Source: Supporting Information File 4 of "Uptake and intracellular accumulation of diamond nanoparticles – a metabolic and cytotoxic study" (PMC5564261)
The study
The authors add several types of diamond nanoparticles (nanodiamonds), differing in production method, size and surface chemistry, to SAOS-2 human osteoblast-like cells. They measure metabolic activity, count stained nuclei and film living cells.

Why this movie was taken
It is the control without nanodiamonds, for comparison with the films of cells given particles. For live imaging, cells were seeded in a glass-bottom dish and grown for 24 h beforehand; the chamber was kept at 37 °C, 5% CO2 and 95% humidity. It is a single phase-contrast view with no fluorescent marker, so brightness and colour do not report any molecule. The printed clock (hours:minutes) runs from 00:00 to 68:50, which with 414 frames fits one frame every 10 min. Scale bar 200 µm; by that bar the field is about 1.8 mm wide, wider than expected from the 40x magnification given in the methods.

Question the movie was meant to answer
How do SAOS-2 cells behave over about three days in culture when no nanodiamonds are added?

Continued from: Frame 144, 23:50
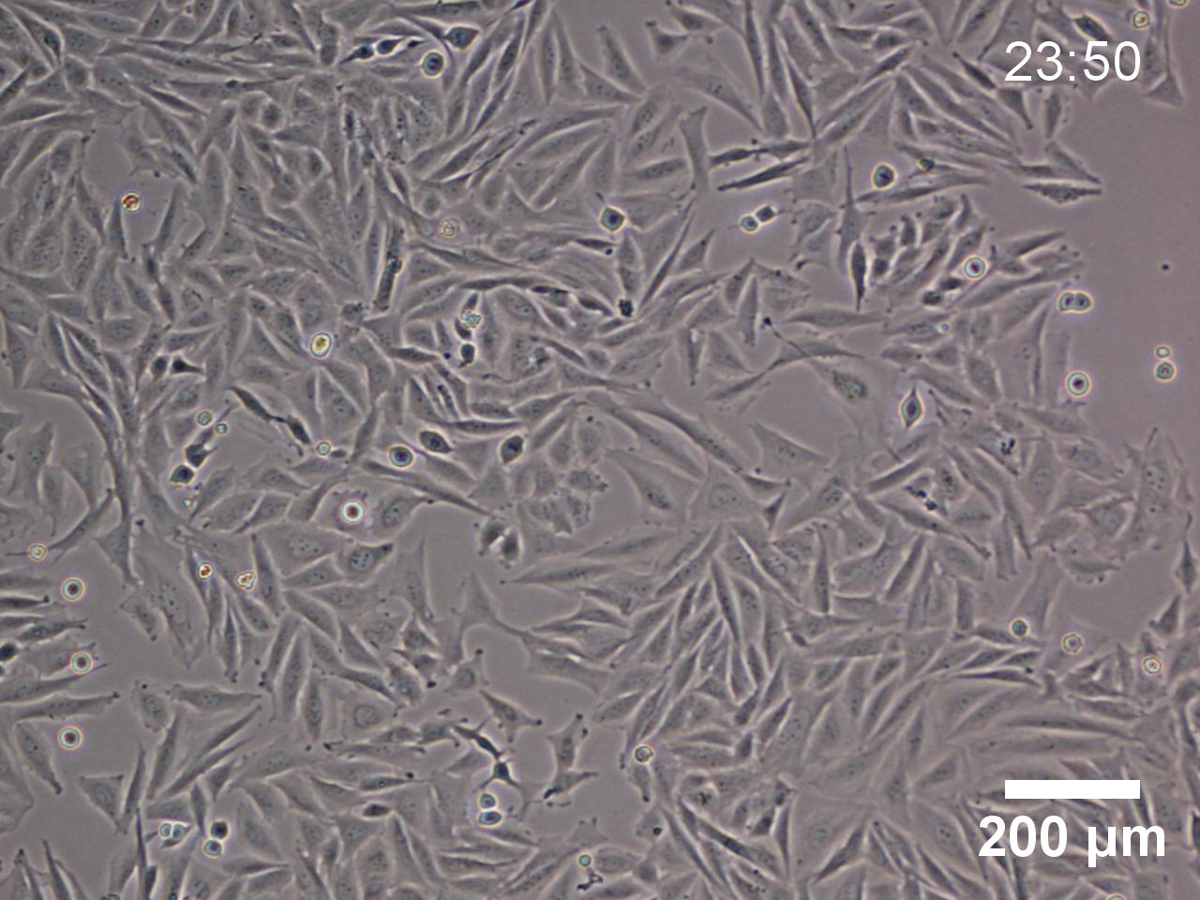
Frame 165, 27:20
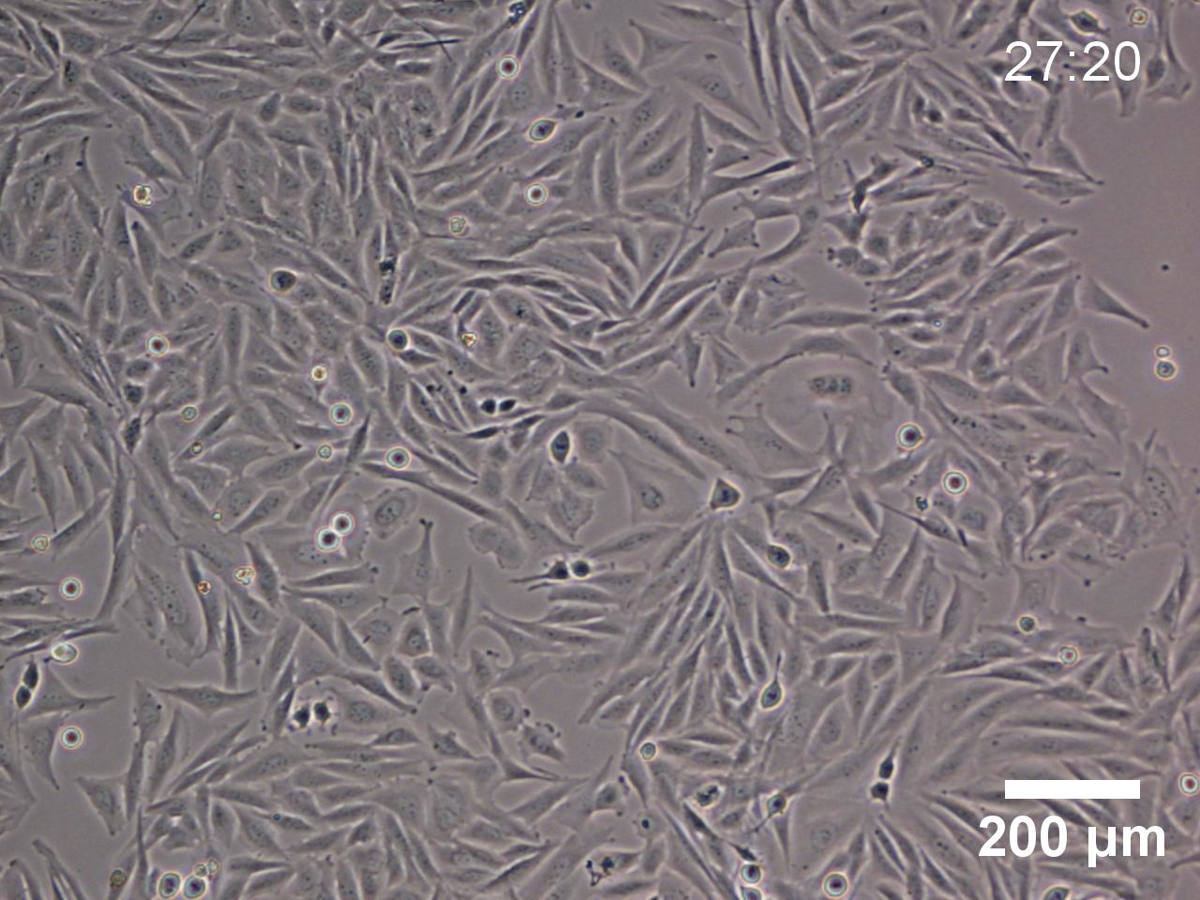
SAOS-2 daughters are now pushing growth onto open glass. At the right-hand margin, a pair seen at 23:50 is flattening by 24:20, when the round cell below it has split; by 25:40 a cell there points into the clearing, and it remains extended at 27:20. Post-mitotic respreading with new adhesions at a free edge probably drives this, though crawling may contribute. Cells also crowd further into the lower central gap.

Below the left-centre gap, one cell is round at 25:40 and two at 26:10; its neighbour rounds and is paired by 27:20. At the gap's edge, another stays round from 25:40 to 26:40 before dividing by 27:20, so mitotic duration varies.

Not every pair is sisters: above that gap, a granular cell contracts beside a persistently round body at 24:20, is round by 25:00, and the two touch by 26:10. Neither respreads, suggesting weak adhesion with arrest or death. Near the right-centre, a giant flat cell with several dark nucleoli or nuclei is probably polyploid or multinucleate.

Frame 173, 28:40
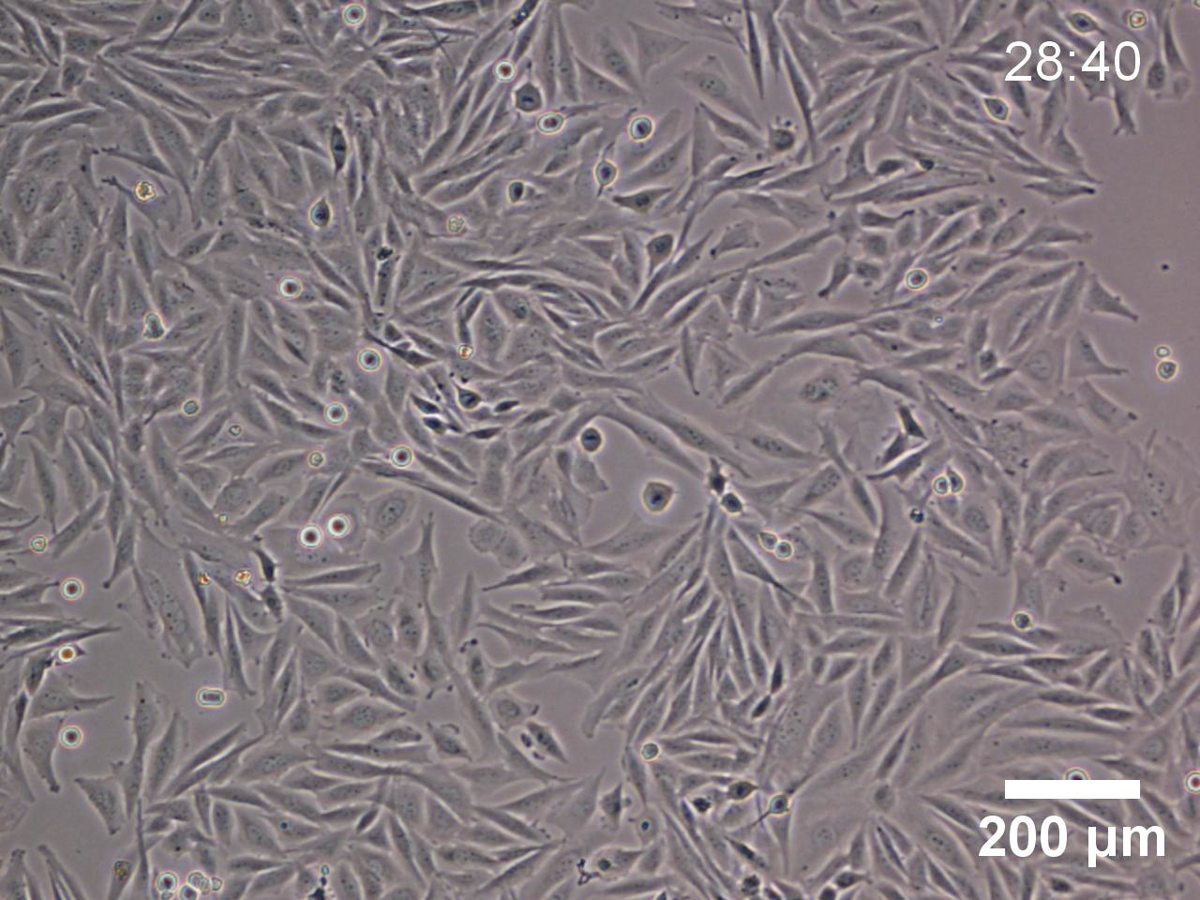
SAOS-2 cells enter another dense wave of mitosis, in which neighbours follow one another closely. Above the central clearing, a tapered cell with a dark bar, probably its metaphase plate, has split by 27:50. The flat cell touching it then contracts by 28:10 and shows its own bar at 28:40. Shared ancestry or chance could explain this sequence without signalling between them. The broad cell beside them gives up its spread margins between 28:00 and 28:30, temporarily baring more of the glass it covered.

Rounding can be incomplete: a triangular cell at that clearing's edge keeps its corners from 27:20 to 28:10, then is two bodies by 28:30. Residual adhesions or retraction fibres probably anchored it.

Sisters need not re-adhere together. In the upper patch, a round cell splits at 27:40; one daughter darkens at 28:00 and has flattened by 28:10, while the other stays refractile until about 28:30 and is dark and re-adhering at 28:40. Unequal residual adhesion could explain the lag, though adhesions are not labelled. The touching round bodies left of centre have moved apart without respreading, consistent with weak adhesion.

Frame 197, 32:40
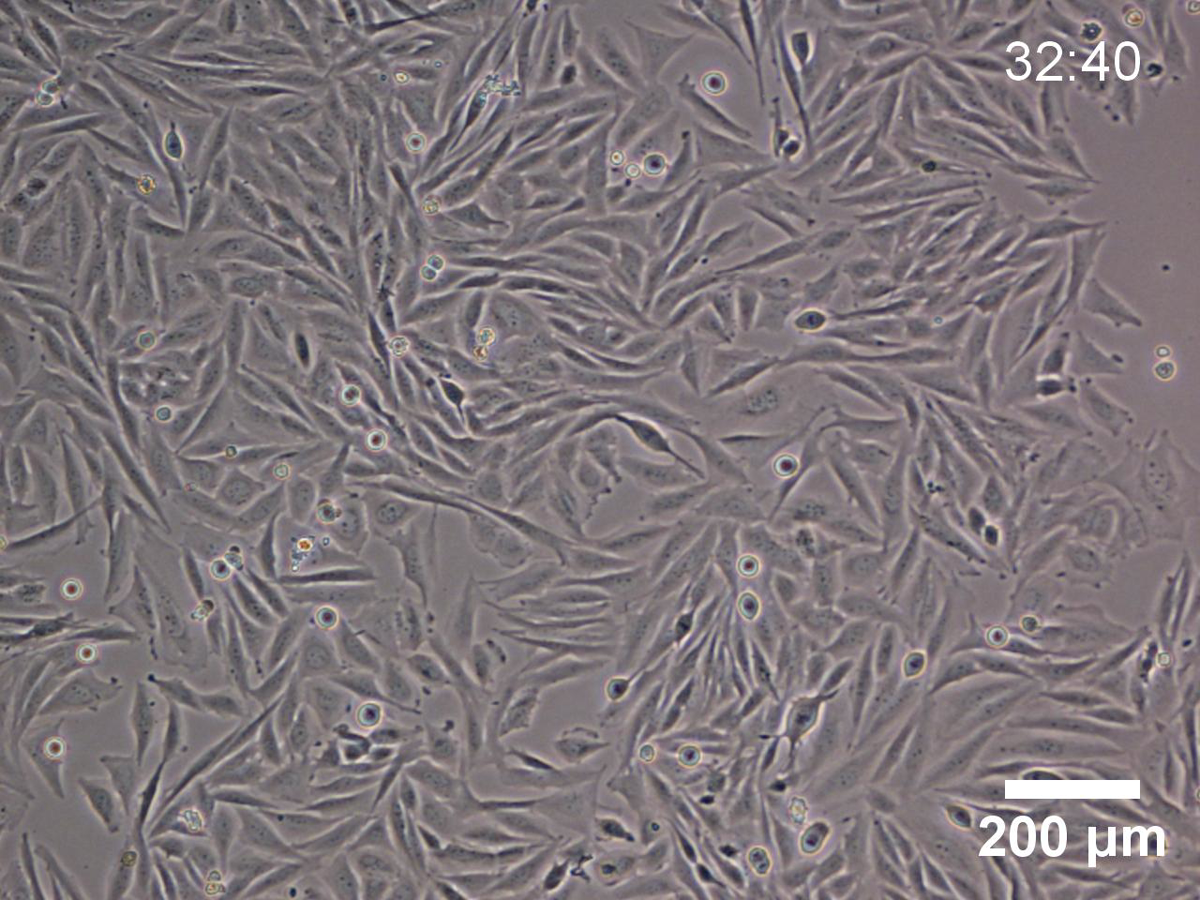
SAOS-2 daughters are now occupying the central clearing. Both cells that rounded at its margin have divided by 29:20, supporting the earlier reading of metaphase in the upper one. Their progeny are flattening by 30:00, and much of the glass is covered by 32:40, probably through respreading combined with crawling. Mitotic entry continues: in the patch above left, a tapered cell at 31:20 is round at 32:00 and paired by 32:40.

Death also becomes clearer. In the dense patch left of the clearing, a cell erupts into many blebs at 29:20 and shrinks to small refractile remnants by 30:40 without recovering. This strongly suggests apoptosis, in which ROCK-driven contraction commonly produces blebs, though caspases are not measured here. The persistently round bodies left of centre fragment during this interval, now favouring death over stable arrest. Near the upper centre, paired bodies at 29:20 become shrunken rather than respreading, possibly after a failed mitosis. New spread cells still outnumber these losses.

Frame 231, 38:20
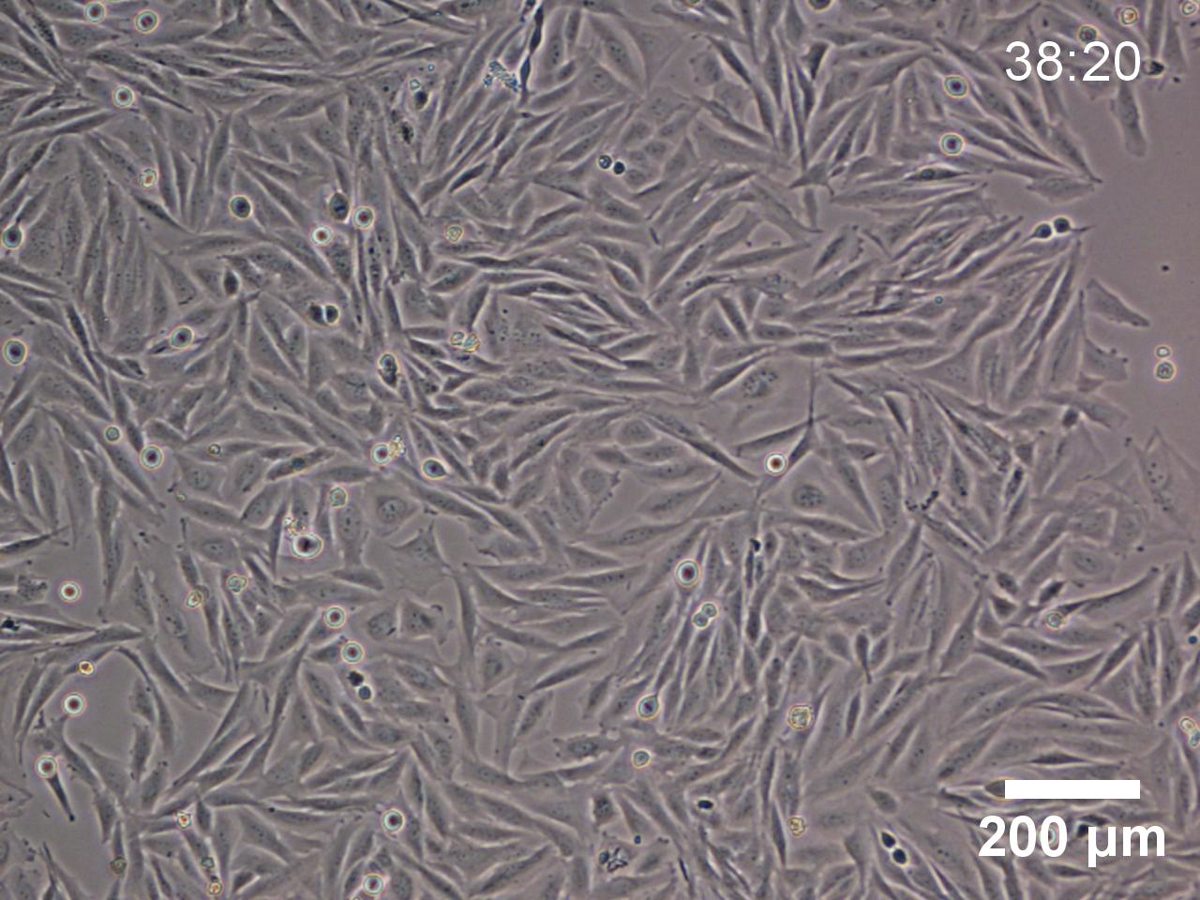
SAOS-2 growth is turning a patchy culture into a nearly continuous sheet, and closing gaps still does not quiet the cycle. In the dense patch right of the lower central gap, several cells are round at 35:30, paired by 36:30 and mostly flat by 37:20. Left of centre, a spindle cell contracts along its length by 35:30; its two daughters lie end to end on that axis at 36:30 and have largely re-elongated by 37:20, again consistent with retained adhesion geometry orienting division and preserving local alignment.

The lower central gap shrinks as cells spread and probably crawl into it, but the outer right margin hardly advances. A cell at its tip rounds by 37:20 and is two bodies by 38:20, so edge cells are cycling without yet driving the front outward.

Near the upper centre, dead material does not stop living neighbours from dividing. Two cells round against the shrunken remnants of the earlier pair; one splits at 34:10 and the other by 34:40, and their daughters are largely flat by 36:30. The two small dark bodies still there at 38:20 are those older remnants, left uncleared within the sheet.

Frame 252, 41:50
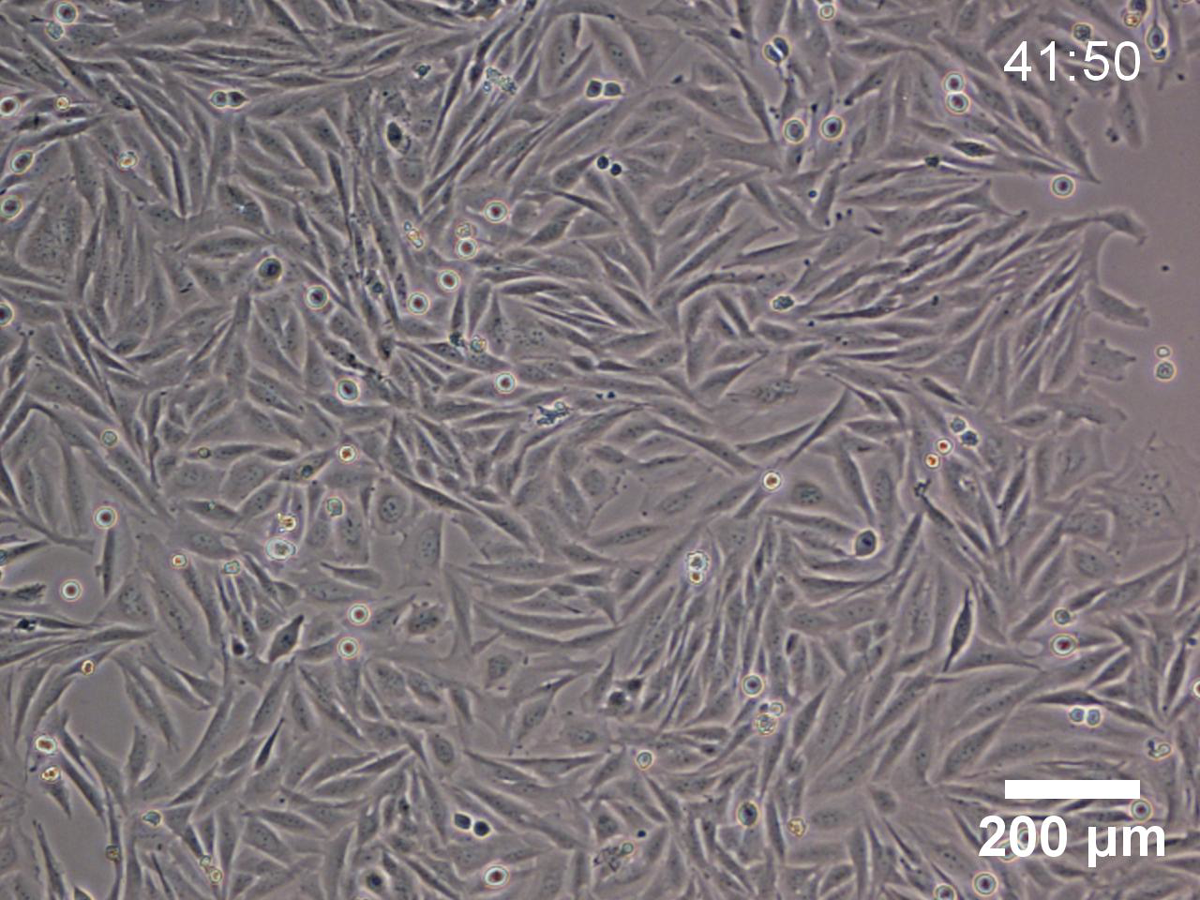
SAOS-2 mitosis varies widely in length, and a long round phase still does not predict a cell's fate. In the left patch, one cell is round at 38:20, paired by 39:00 and flattening at 39:30. Another nearby stays round from 38:20 to 40:40, yet has two daughters by 41:20 that have largely flattened by 41:50. The spindle checkpoint probably holds such cells until their chromosomes attach properly, though chromosomes are not labelled here. Other delays end differently. Beside the lower aligned bundle, one cell is already round at 38:20; a neighbour rounds against it at 39:10 to 39:30 and has split by 40:30, but the first stays single and is covered in blebs by 41:30. Apoptosis after prolonged rounding is therefore likely for it, and the extra lobes beside it belong at least partly to the neighbour's daughters. Near the centre, a contracted cell is a blebbed cluster by 41:20, possibly apoptotic.

At the right margin, progeny of the tip cell seen dividing at 38:20 extend beyond the old edge from 39:00 and form a concave bridge to the cell below by 41:20. Edge division is therefore now helping to advance the front locally, probably through protrusion and contractile tension between adhesions.

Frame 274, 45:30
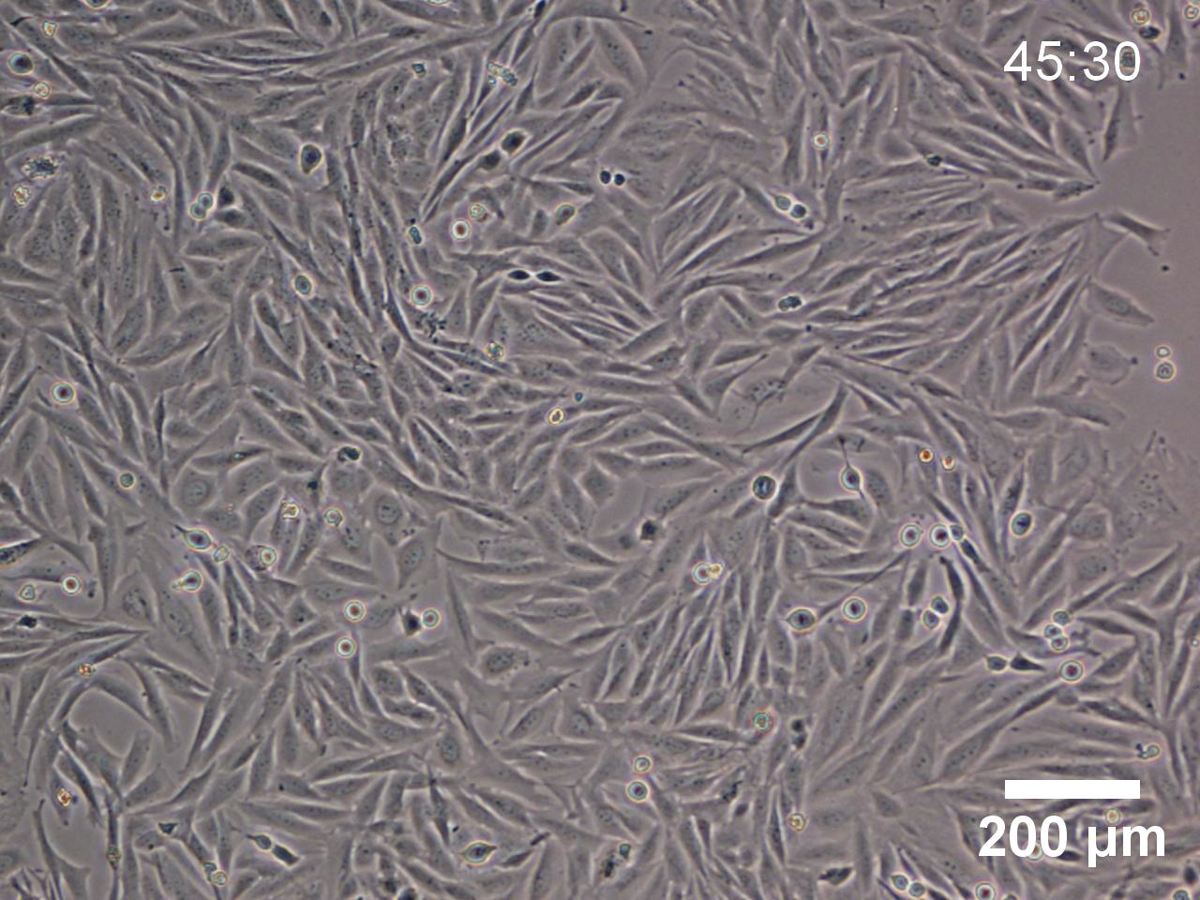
SAOS-2 cells right of the lower central gap enter mitosis almost together, so local crowding still does not hold back the cycle. Most are flat at 43:40; by 44:20 a row of neighbours has contracted, baring glass between them, and another group follows just above by 44:50. One cell is pinched in two at 44:50, and elongating cells are re-covering part of the bared glass at 45:30, while several remain round. Shared ancestry could explain this synchrony, but lost tension as neighbours retract might also help cells round, and not every cell's outcome is visible.

Beside that gap, a broad cell with a large nucleus is round at 43:40 and paired at 44:20; one daughter then appears as a teardrop with thin tails at 45:30, suggesting incomplete re-adhesion.

The lobed body beside the aligned bundle has dwindled to a small remnant, now favouring death. At the right margin, the concave bridge has parted, leaving a separate spindle cell outside, so that advance was only loosely anchored.

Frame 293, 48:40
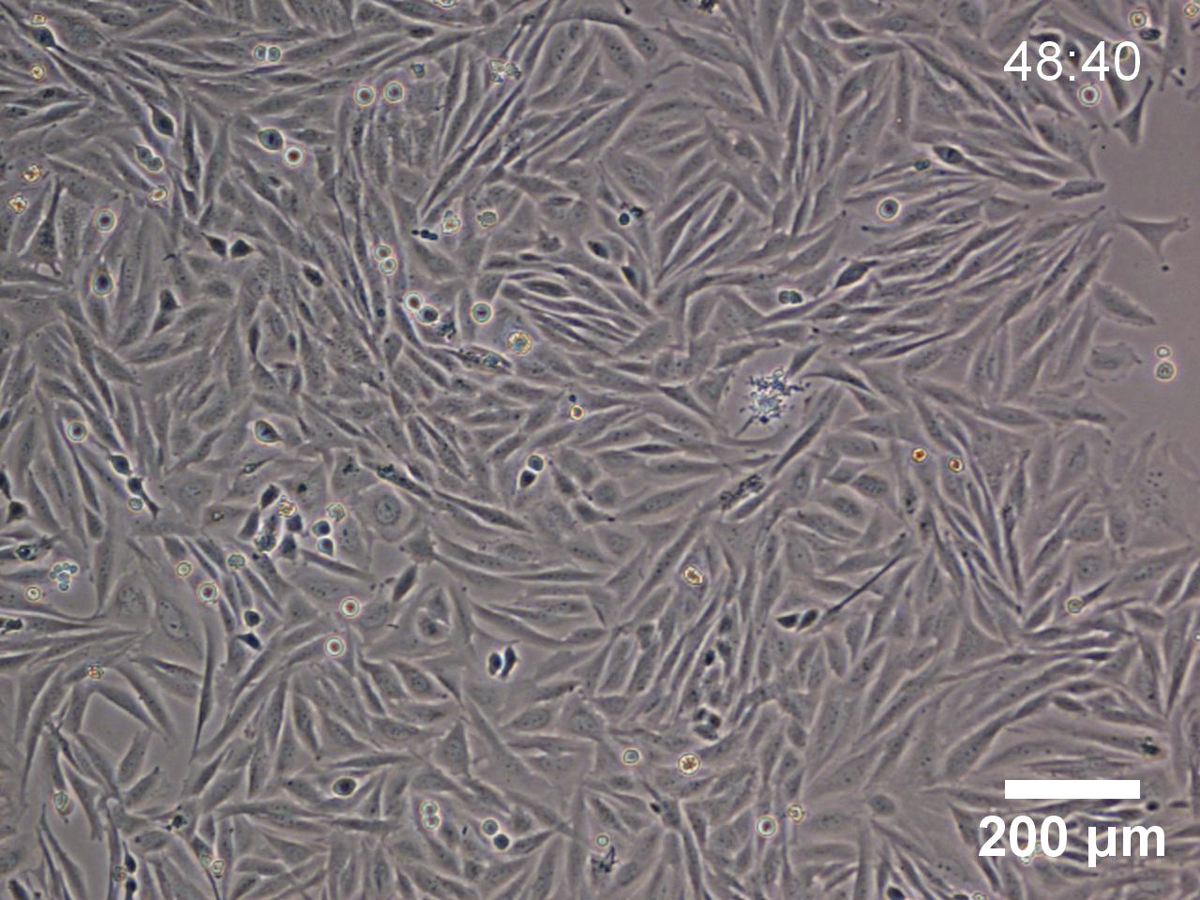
SAOS-2 cells continue to divide as tightly packed neighbours, so near-confluence still does not visibly arrest their cycle. In the left patch, two adjoining cells contract by 46:00 and become four bodies by 47:00. Their progeny are compact but elongating at 47:40 and largely flat by 48:40. Beside the lower aligned bundle, a row of cells draws in at 47:40, forms a column of rounded bodies by 48:10 and is darker and flattening at 48:40. Adhesion is probably rebuilt here within 30 to 60 minutes, faster than some earlier pairs. A crowd of compact cells also forms left of centre around refractile remnants, without visible effect from the dead material.

Death can be equally abrupt. A very broad flat cell near the right-centre retracts into branching strands by 48:10 and is a spray of blebs by 48:40, baring its glass. Apoptosis is likely, perhaps after genome instability. At the right margin, the detached spindle becomes three-pointed, probably probing for adhesion, while the front barely advances.

